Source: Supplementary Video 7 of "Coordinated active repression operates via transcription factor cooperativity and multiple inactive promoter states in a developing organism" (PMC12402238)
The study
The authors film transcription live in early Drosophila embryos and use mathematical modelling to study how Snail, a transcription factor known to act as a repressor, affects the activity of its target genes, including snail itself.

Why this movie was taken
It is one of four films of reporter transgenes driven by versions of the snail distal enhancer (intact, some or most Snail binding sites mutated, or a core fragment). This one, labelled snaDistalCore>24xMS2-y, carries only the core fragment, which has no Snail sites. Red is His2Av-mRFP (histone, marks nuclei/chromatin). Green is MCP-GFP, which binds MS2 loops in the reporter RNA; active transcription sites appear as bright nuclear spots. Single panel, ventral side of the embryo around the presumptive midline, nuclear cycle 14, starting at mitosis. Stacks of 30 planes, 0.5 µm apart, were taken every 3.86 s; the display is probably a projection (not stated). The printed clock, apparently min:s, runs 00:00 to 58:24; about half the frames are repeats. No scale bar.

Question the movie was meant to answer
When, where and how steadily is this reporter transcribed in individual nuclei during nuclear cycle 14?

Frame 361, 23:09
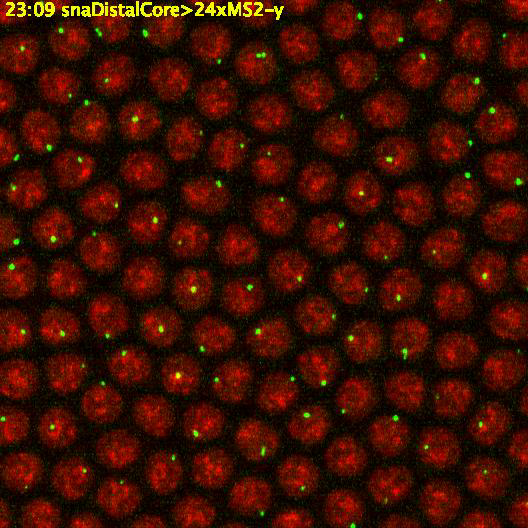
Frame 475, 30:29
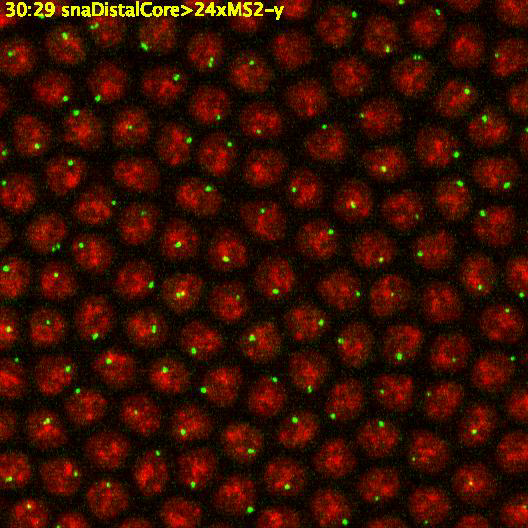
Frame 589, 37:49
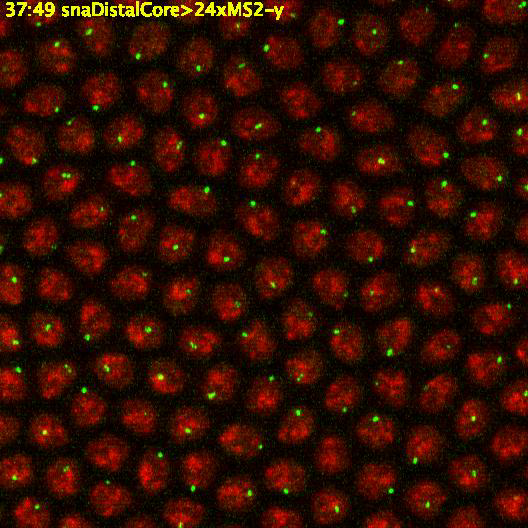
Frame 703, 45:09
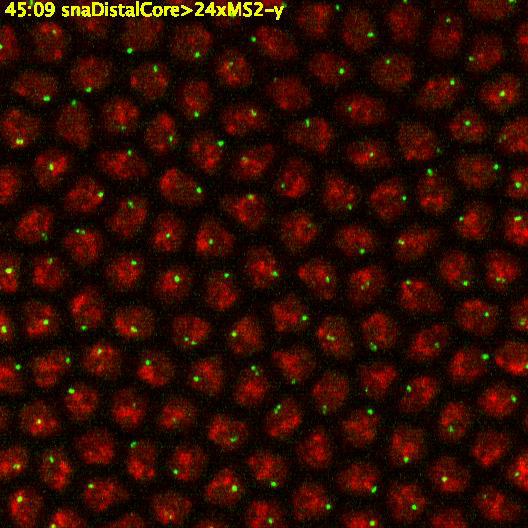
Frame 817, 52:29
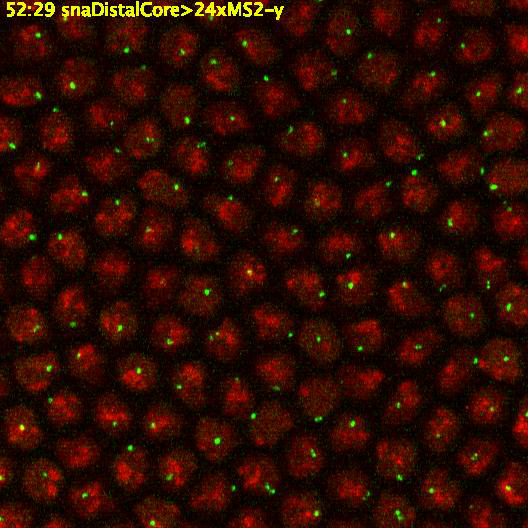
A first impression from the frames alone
Each active locus appears to keep its own address in the nucleus for tens of minutes, and the address differs between neighbours. Seen: in the close-ups one locus stays just below its nucleus's His2Av mass, another at the upper-right edge and a third at the upper-left edge, in nearly every sampled frame from about 21-23 min to about 45-52 min. Inference: the nuclei hardly rotate in this plane and the locus is confined to a small territory. In established work, Rabl organization fixes height in the nucleus but not the angle around it, so the angle may be inherited from the previous mitosis. I sampled frames about 100 s apart, so short excursions could be missed.

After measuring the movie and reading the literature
Active genes hold position while nuclei slowly turn
In fly embryos each active gene copy mostly stays in its own sector of the nucleus for half an hour, while the projected pattern of chromatin drifts, on average, counter-clockwise on the screen by about 10-20 degrees in 20 minutes in all six films measured.

What could not be tested comes first. These films are projections, so height in the nucleus, a lamin-defined rim and the viewing direction are unknown, and handedness is stated on screen only. Inheritance of the angle from the previous spindle was attempted, but my sister pairing was unreliable (44 pairs from 274 parents), so the lack of any relation is not a negative result.

The first reader noticed that active reporter copies seem to keep their own place in each nucleus. They do. I tracked all nuclei and measured each MCP-GFP spot relative to its nuclear centroid every 7.7 s. In 98 nuclei the position vector still correlates at 0.78 with itself after 20 min, whereas spots from other nuclei give about zero. Between about 23 and 45 min, 51 of 62 nuclei changed angle by less than 45 degrees and none by more than 90; neighbours share no common angle. Movies 4, 5 and 6 behave alike, so persistence is seen with and without Snail sites.

The His2Av pattern is a marker for the nucleus itself. It stays self-similar for 10-20 min and is unrelated to that of other nuclei, so nuclei do not spin freely. Confinement and Rabl order are established in flies, and the source paper's own Methods separate alleles by their place around the nuclear centre. Persistence is thus expected in kind.

'Hardly rotate' hides a small directed drift. Between 18 and 38 min the texture turned counter-clockwise on screen by 11 to 20 degrees on average in six of six embryos, in about 585 of 740 nuclei followed throughout; the lattice turned by 0.8 degrees or less. Spots drifted the same way in four of four embryos. An imposed rotation is recovered and mismatched nuclei give zero.

Some results go against a simple reading. Texture from 6-16 min is noisy and mostly of the opposite sign, several short spot windows are positive, and two of 24 image quadrants are not distinguishable from zero. Spot and texture steps correlate only weakly (r 0.15-0.21), and subtracting texture rotation does not reduce spot motion. So rigid rotation is not shown; untwisting of chromosome arms during nuclear elongation remains possible, and the cause is untested.

Handed nuclear rotation is known in Caco-2 cells, and live fly work mentions rotation only as a nuisance. What is left as new is a handed drift in ventral blastoderm nuclei; my literature reach was limited.

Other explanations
1. Persistence is chance or a shared image offset (under 2%). The shared mean offset was removed, and swapping nuclei abolishes it.
2. Nuclei rotate freely with spots fixed by chance (under 2%). Summed His2Av rotation over 20 min has SD about 20 deg, and 10% or fewer of the followable nuclei exceed 45 deg in the five movies of a check. Caveat: nuclei that turn fast could drop out of that set.
3. Handed drift is an analysis artefact (about 10%). Against: an imposed -10 deg is recovered, mismatched nuclei give about 0, spots and texture agree in sign, and all 24 quadrant means are negative. For: two of the 24 are not distinguishable from zero (main top right -3.0+/-5.0; Movie 6 bottom right -3.1+/-3.6). The mirror test flips sign by construction and is not evidence.
4. Handed drift is a projection effect or an untwisting of coiled chromosome arms as nuclei elongate in z, not whole-nucleus rotation (about 35%). The weak spot-texture coupling leaves this open; inner and outer rings turning alike and the single locus turning argue against pure depth sampling. It cannot be tested without z data.
5. Angle inherited from the parent spindle: 37 putative sister pairs showed no mirror (|R| 0.07, p 0.85) or rotational relation (p 0.83). Pairing was poor (44 pairs from 274 parents, some visibly doubtful), so this is inconclusive.

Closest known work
PMC12402238 (source; opened by keyword passages): uses locus position relative to the nuclear centre to tell alleles apart. No measurement of persistence or rotation in the passages read.
PMC8294847 (Child et al., eLife 2021; opened by keyword passages), nearest for the locus: tracks MS2/PP7 loci live in fly embryos, but only distances between homologues, because absolute positions were not obtainable owing to 'cellular rotation and motion'. Left as new: the single-locus angular persistence curve.
PMC12387757 (eLife 2025; opened by keyword passages), nearest for the drift: nuclei of isolated human Caco-2 cells rotate clockwise seen from the apical side at about 50 deg/h, driven by actomyosin. Same kind (handed nuclear rotation, comparable speed: here about 30-60 deg/h); different organism, culture and, on screen, direction. It cites handed nuclear rotation in zebrafish melanophores. Left as new: a handed drift in fly blastoderm nuclei.
PMC8116211 (abstract only): de novo 3D genome organisation in early fly embryos.
Classic constrained-diffusion and Rabl work in fly embryos is established knowledge from memory; I did not open it.

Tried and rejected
Rejected: free rotation of nuclei, shared offset, chance; neighbours sharing an address; whole-field rotation as source of the drift.
Inconclusive: sister symmetry and spindle inheritance, because pairing was unreliable.
Results against the handed drift: 
- Texture at 6-16 min was positive in 5 of 6 movies (+1.4 to +7.4 deg, errors 3.4-8.3) when chromatin is nearly uniform and correlations are low. 
- A few 4-min texture windows were about zero or positive (main 22-26 min +0.8; Movie 6 10-14 min +0.3; Movie 2 6-10 min +0.2). 
- Spot windows were positive in some 5-min intervals (main 43-48 min +4.5+/-3.3; Movie 4 8-13, 13-18, 23-28 and 33-38 min +0.5 to +2.3) and main 10-20 min (+3.1+/-6.1); a check. 
- Single 2-min texture steps are only 56-59% negative, and spots only 65-69% negative over 20-40 min.
Failures: a check returned nothing and was rerun at half size; the control in a check returned nan and was fixed in a check. 
Not done: Movie 3; check of display mirroring; 3D measurement; lamin label.

